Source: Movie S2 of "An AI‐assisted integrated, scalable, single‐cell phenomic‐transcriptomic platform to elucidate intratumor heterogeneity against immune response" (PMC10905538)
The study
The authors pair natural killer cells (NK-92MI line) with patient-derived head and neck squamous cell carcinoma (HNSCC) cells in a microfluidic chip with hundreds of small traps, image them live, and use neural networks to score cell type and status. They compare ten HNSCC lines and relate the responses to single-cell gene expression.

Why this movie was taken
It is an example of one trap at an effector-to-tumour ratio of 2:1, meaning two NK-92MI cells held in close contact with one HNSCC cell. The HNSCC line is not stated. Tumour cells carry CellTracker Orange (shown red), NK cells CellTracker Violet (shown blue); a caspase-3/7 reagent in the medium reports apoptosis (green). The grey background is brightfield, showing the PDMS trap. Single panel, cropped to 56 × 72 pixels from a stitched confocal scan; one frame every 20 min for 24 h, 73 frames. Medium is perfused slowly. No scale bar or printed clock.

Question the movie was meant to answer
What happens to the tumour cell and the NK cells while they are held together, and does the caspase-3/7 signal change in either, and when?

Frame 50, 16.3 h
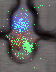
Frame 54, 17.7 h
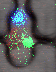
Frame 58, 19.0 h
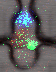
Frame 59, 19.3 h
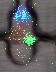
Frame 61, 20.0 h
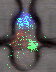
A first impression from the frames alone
A large pale body grows under the corpse and appears to push corpse and NK cell up the channel. A rounded, Orange-poor body with scattered reporter specks appears at the pocket floor at 16.0 h and fills most of the pocket by 17.7 h, with a lasting boundary to 24 h. Corpse and NK mass rise by about the same amount. A giant cytoplasm-poor bleb would mean osmotic swelling and membrane failure almost together with caspase activation, and that a swelling corpse can physically separate itself from the effector in confinement. The rival is medium drawn in beneath a lifting corpse. Its specks are denser than in the empty pocket early on and then dwindle, which favours cell-derived contents.

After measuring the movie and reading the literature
Pale compartment beside a killed tumour cell
In one of three filmed traps, a lasting pale region with traces of tumour-cell dye appeared beside a tumour cell as its death reporter switched on and the corpse and killer cells moved up, which may be the ballooning of a rupturing cell, although the cause of the movement was not tested.

What could not be tested comes first. No membrane dye, z-stack or bead movie exists, so neither a membrane around the pale region nor its cause is shown. Two measurements went against the first reading: the area holding any red dye does not exceed living size after death (914 px at most, against 855-905 alive), and the lasting pale body occurs in one of three movies.

What is seen is clear enough. The tumour cell condenses on the pocket floor from about 11 h. At 15.7-16.3 h reporter pixels rise from 50 to 144, with the largest fall in red dye of the whole movie, 25% in one step. Within those frames a pale, rounded, dark-rimmed body appears at the floor; its upper edge climbs to y 46-47 by frame 54 and stays near there to 24 h.

The same pocket, empty under the living cell, is the internal control. Specks cover 0.4-0.8% of it when empty, 10.4% just after death and about 2% at the end; red excess goes from about 2 to 6.9 and stays at 4.3-5.5 for hours; there is no blue excess. A halo does not explain this. I therefore favour cell-derived contents, a balloon or re-expanded ghost, at about 55%. A thin out-of-focus remnant, or medium drawn into an open trap, remain real rivals.

Pushing is weaker, about 30%. By frame 54 corpse, NK cell and pale edge have risen by about 15, 22 and 18 px. But a live cell left the same floor at frames 21-22, with an NK step of 8.9 px, close to the 10.7 px step at death.

The other movies agree only in part. In the 1:1 movie the zone between corpse and NK is filled with reporter for one frame and is nearly clear by the next. In the 3:1 movie the corpse pales without a pale body. What recurs in 3 of 3 is timing: the largest upward NK step falls in the interval of the largest reporter rise, or one interval later in S2.

The paper shows the 1:1 gap in Fig 1e without comment; Figs 1-5 and the supplement text do not describe the S2 event. The nearest paper opened is PMC5216131, where caspase-3 cleavage of DFNA5 gives ballooning; secondary necrosis can also be GSDME-independent. What is left as new is one confined NK-HNSCC example and an untested mechanical idea.

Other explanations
1. Medium back-filling under a lifting corpse (about 25%). FOR: top opening, side channels and pillar gap, 0.01 ml/h perfusion; a live cell left the floor at frames 21-22 and clear medium filled behind; red area does not exceed living size; in S1 the zone's excess red and specks largely vanish in one frame, as medium would. AGAINST: pocket medium under the living cell had no comparable specks or red, and here both last for hours.
2. Thin corpse remnant above or below the focal plane (about 15%). FOR: single 2D scan, weak diffuse red, red area equal to living size. AGAINST: rounded growth from the floor over five frames.
3. Ballooning real but the group moved by flow or NK motility: fits all data except the pushing claim; not excluded.
4. Halo, drift or display artefact (under 3%): against it, halo control and registration.
5. Body from an NK cell (under 3%): no blue excess in the pocket.

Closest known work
Nearest, PMC5216131 (passages read): caspase-3 cleaves DFNA5/GSDME; dying cells bleb then balloon. Same: caspase signal then ballooning. Differs: drug or virus, macrophages/293T, no NK, no trap.
PMC7181755 (passages read): large bubbles in caspase-3/GSDME pyroptosis of cancer cells; drugs, no NK.
PMC7794676 (passages read): review; an NK line causes pyroptosis of GSDME-overexpressing HeLa. Same: NK-driven lytic death. Differs: no confinement.
PMC8323222 (passages read): NK cells kill by apoptotic or necrotic modes, blebbing then lysis; open wells.
PMC12697764 (passages read): secondary necrosis can be GSDME-independent.
PMC6092488 (passages read): an NK-92-derived line on HeLa; rounding and shrinkage.
PMC5562680: NK-92MI in microwells; nothing relevant in the passages returned.
PMC8188724, PMC8815235 (not opened): GSDME pyroptosis in head and neck cancer.
Left as new: one confined NK-HNSCC example, and the untested idea that swelling displaces the killer; two searches found no report of that.

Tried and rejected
Swelling beyond living size: tested, not supported. Repetition of a lasting pale body in S1: tested, rejected; the S1 zone loses its signal within a frame. My first-draft use of S1 area growth (624 to 980 px) as support: withdrawn, because the S1 red background patch is contaminated. General enlargement: S3 shows none. Halo: rejected. Drift: registered. NK-derived body: no blue excess. Closed pocket: rejected. Brightfield grey level as a membrane test: inconclusive (0.92 below, 1.03 above). Interface on the right side (x 22-28): contaminated by the green nucleus, not used.

